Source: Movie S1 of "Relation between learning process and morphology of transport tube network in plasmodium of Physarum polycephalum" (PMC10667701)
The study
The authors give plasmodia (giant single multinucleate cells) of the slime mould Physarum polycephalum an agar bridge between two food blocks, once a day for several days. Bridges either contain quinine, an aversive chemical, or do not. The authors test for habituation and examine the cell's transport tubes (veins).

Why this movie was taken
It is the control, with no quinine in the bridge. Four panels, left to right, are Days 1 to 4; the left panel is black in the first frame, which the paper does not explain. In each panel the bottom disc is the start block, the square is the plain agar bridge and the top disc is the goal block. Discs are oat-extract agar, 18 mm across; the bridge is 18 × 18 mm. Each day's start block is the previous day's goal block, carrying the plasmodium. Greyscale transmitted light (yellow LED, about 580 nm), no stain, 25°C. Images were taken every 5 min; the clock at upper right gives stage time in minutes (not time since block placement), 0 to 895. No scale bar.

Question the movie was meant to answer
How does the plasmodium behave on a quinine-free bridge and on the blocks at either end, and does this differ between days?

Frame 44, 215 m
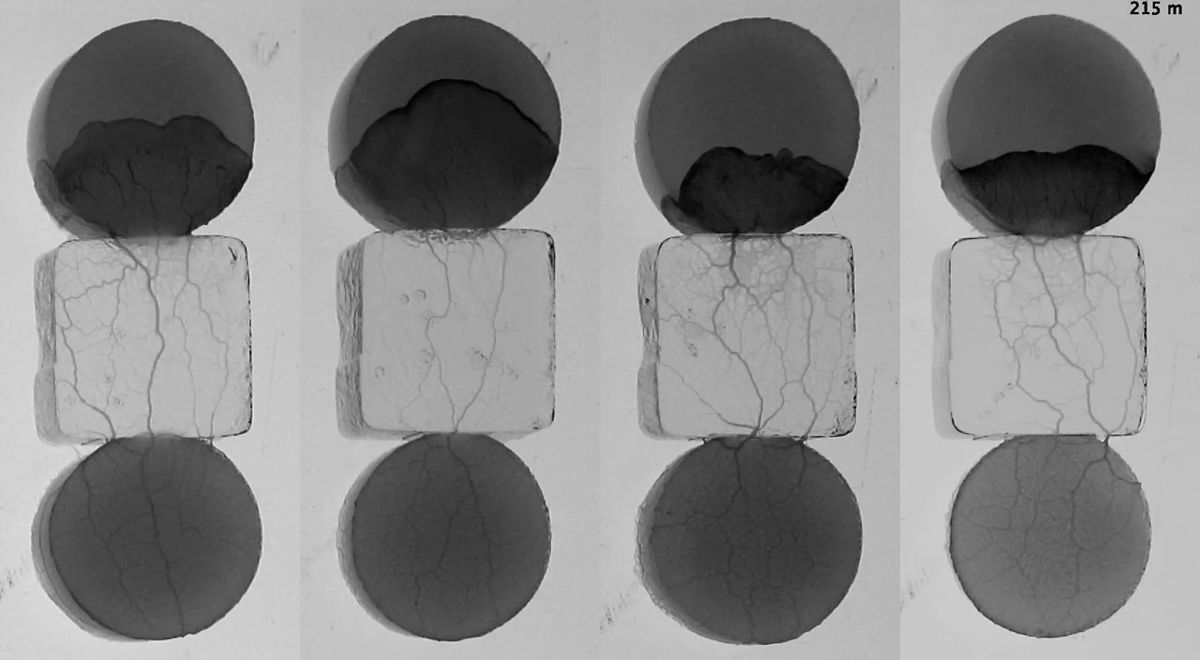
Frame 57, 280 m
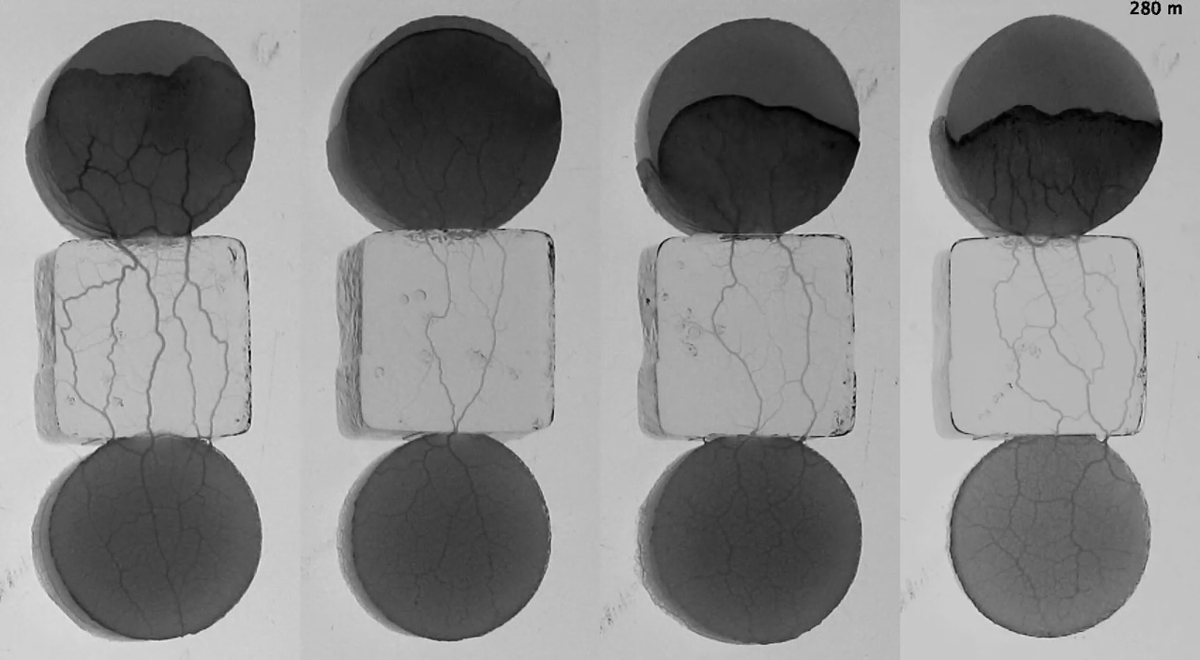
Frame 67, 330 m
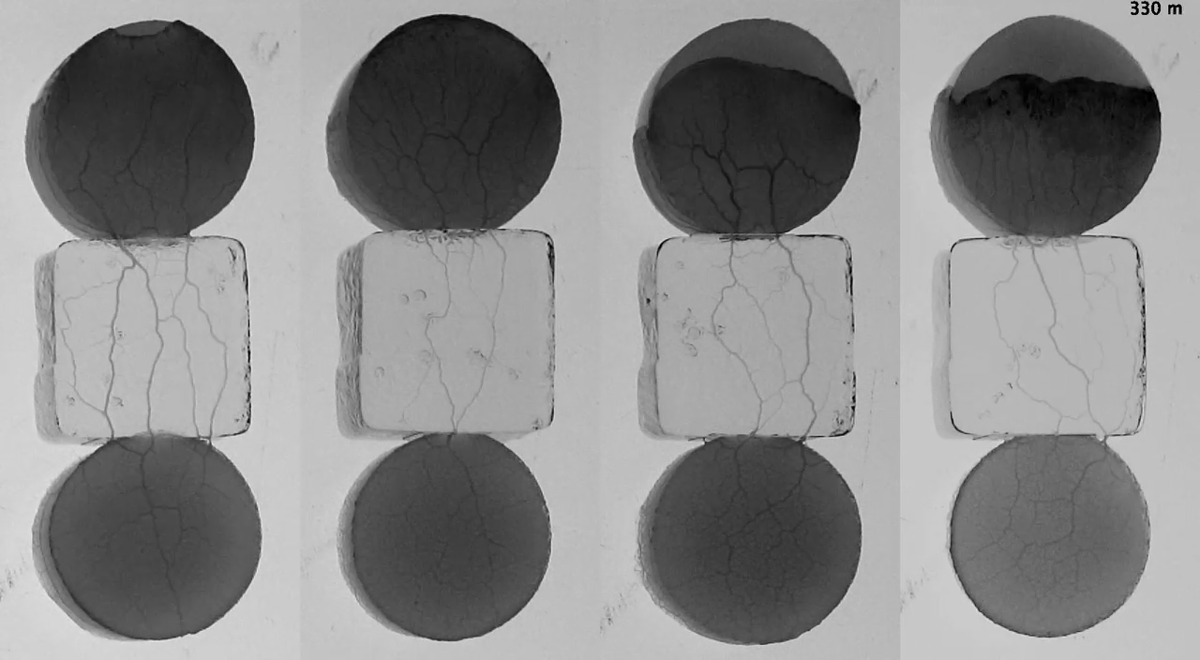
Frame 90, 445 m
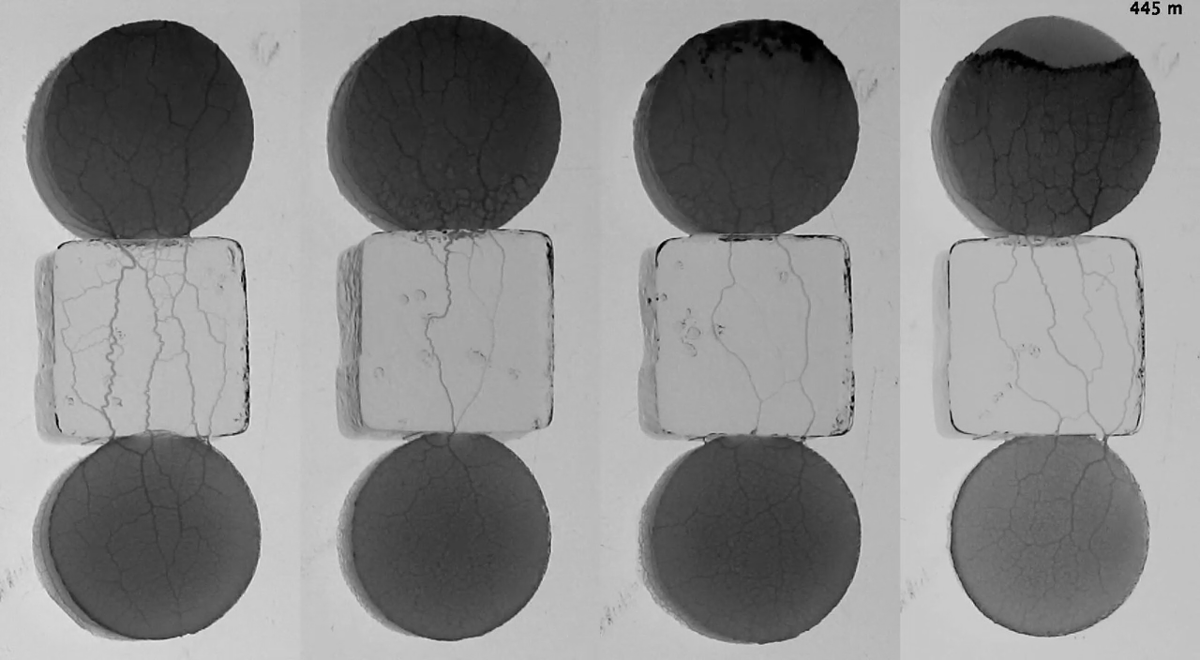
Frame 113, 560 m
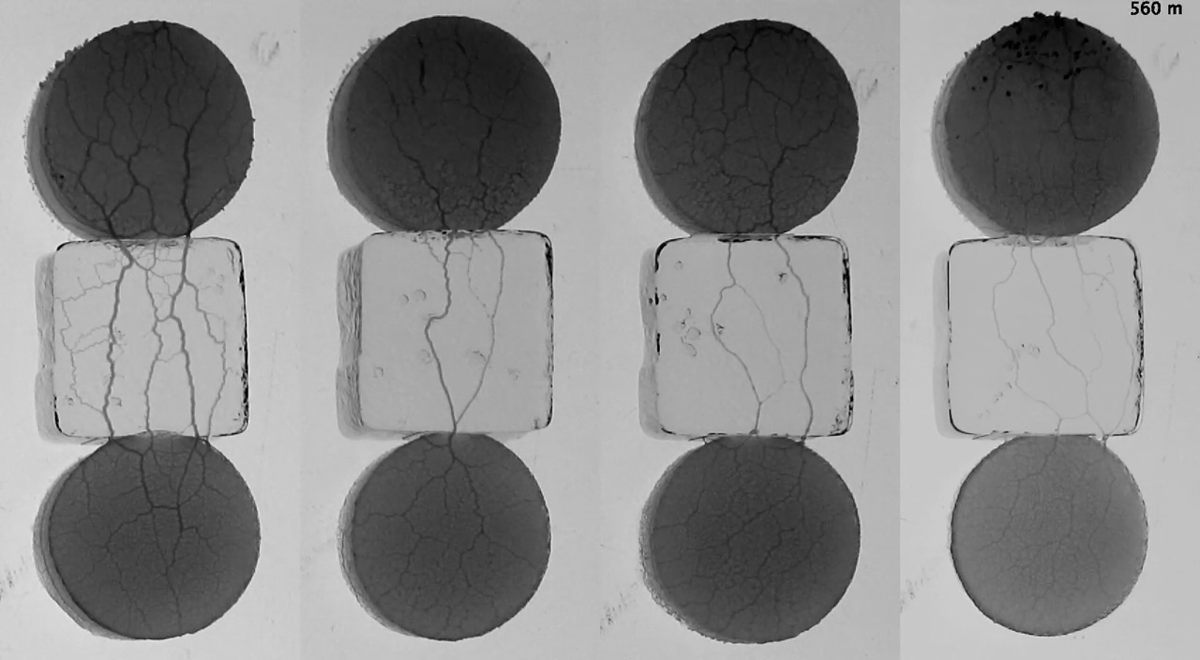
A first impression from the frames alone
Waviness starts in one vein and reaches its neighbours later, on one shared agar surface. Seen: at 330-355 m the long veins run fairly straight. At 380 m one flanking trunk is clearly undulating, with bends spaced very roughly 1 mm apart, while the central trunk is wavy only in part and the outer veins are smoother. By 405 m the central trunk's lower half undulates too, and waviness persists to about 485 m. Inference: a staggered onset argues against uniform agar shrinkage or camera distortion as the sole cause. It suggests each vein can lengthen, lose axial tension or change adhesion on its own. Just before onset the veins were thin (355 m), so a narrowing-then-refilling history may matter more than calibre at any one time.

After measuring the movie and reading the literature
Slime mould veins lengthen and buckle separately
On one slab of agar, four neighbouring veins of a slime mould each became about 5-11% longer between their two ends and folded into waves, one vein 10-15 minutes after the other three, and three of the four were almost straight again a few hours later.

The key limit first. I expected veins to buckle as they refill. Counted over 14 veins, vein mass rose in 10 of 15 waviness rises, no better than arbitrary intervals in the same traces (51-72%). The cause is therefore open, and no force, flow, adhesion or wall marker was available to test it.

What is seen is firm. On the Day 1 bridge, 4 of 4 traced long veins go from nearly straight at 325 min to wavy by 390-405 min. They lengthen by 10.6, 8.3, 5.5 and 4.7%. Half-rise times are 380 (left), 393 (central), 383 and 379 min (right pair). The central vein is late by 10-14 min; the other three cannot be ordered. So the stagger is real, but it is one late vein of four, by 2-3 frames.

On Day 1 the agar is not responsible: marks change spacing by about 0.6% or less during onset. Nor were bends hidden: the central vein was equally dark at 360-370 min, when straight, and at 405 min, when wavy.

The first reader saw part of a longer history. A weaker wavy episode at 275-295 min had just been straightened. Later, three of the four veins become almost straight by 605 min (1.004-1.008); the fourth stays at 1.037.

Similar waves appear in one quinine vein and in three of four measured veins of the Day 5 control; none was evident in a coarse look at Video6. The best second case of independence is the Day 5 cutoff panel: the thick vein shortens by about 2% and stays nearly straight while its thin neighbour lengthens and buckles, then straightens. Day 2 is also discordant; Days 3 and 4 are weak or partly mistraced.

Buckling between fixed ends is my reading of these shapes. The reader's inference that each vein can lengthen or lose tension separately is supported as to lengthening; tension and adhesion are untested. 'Narrowing then refilling' is not supported as a rule: the central vein refilled at 360-370 min without bending.

The paper does not discuss this, although Figures 1D, 3A and 9B happen to show crooked tubes. The nearest paper opened, PMC10234634, follows individual vein fate by radius; buckling of growing clamped rods is known theory (PMC6510852). What is left as new is separate, reversible change in vein length. Older strand mechanics was not reachable, so I call it a new case of a known kind.

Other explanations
1. Agar shrinkage or drying as main cause (about 3%). For: the Day 1 slab contracts about 0.8% by frame 98. Against: up to about 10% needed; about 0.6% or less during onset; waves reverse; straight and wavy veins share a slab.
2. Imaging, compression or visibility artefact (about 2%). For: veins near 3 px wide. Against: B equally dark when straight and wavy; bends persist over frames.
3. Loss of tension or of adhesion, without new length (about 10% alone). For: no consistent calibre change. Against: slack alone does not lengthen a tube between fixed ends unless it was under compression. May contribute.
4. Tube fed in from the blocks (about 5%). For: trunks continue onto both blocks. Against: B becomes wavy both above and below a junction that stays put. No wall markers, so not excluded.
5. Refilling or pressure-driven elongation as the cause. For: Video2 and the thin vein of Video5. Against: 10 of 15 rises is no better than chance. Left open.
6. Flow-driven meander: not testable at 5-min sampling.

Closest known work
Nearest opened: PMC10234634 (passages), vein fate in Physarum. Same: neighbouring veins follow individual, time-delayed courses. Differs: about radius and shear; vein length is only a parameter in the passages read. Left as new: contour length and bending of single veins also change, separately and reversibly.
PMC6510852 (passages): a growing clamped rod on an elastic foundation buckles; heterogeneity of growth, stiffness or adhesion alters the pattern. Same: candidate mechanism. Differs: theory, no Physarum.
PMC13635908 (passages): circumferential actin dominates Physarum tubes; no buckling in the passages read.
PMC8414815 (abstract opening only): artery bent buckling and tortuosity.
PMC7810851, PMC11528663 (listing only): Physarum network morphology and vein diameter.
Not retrieved: older strand-mechanics work, mostly not open, so absence from print is weakly tested. That strands contract and elongate lengthwise is established knowledge.

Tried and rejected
Refilling as general companion of onset: 10 of 15 rises, not above background; dropped from the headline. Simple calibre-length law: near zero around onset; over the long record negative for A, B, C (-0.62, -0.41, -0.59), about zero for D, and positive for L (0.76), whose late values are unreliable after new plasmodium invades the left edge. Agar shrinkage rejected on Day 1 only. Visibility rejected by matched darkness. Ordering of A, C, D not supported. Bend spacing against diameter not testable at 3 px width. The first Video2 trace jumped between folds; its replacement covers only the middle segment and cuts some bends, underestimating length. The Day 4 middle trace left the vein at a fork. The event rule used 5-frame smoothing and a 12-frame limit chosen once; it can start an event before the true onset.

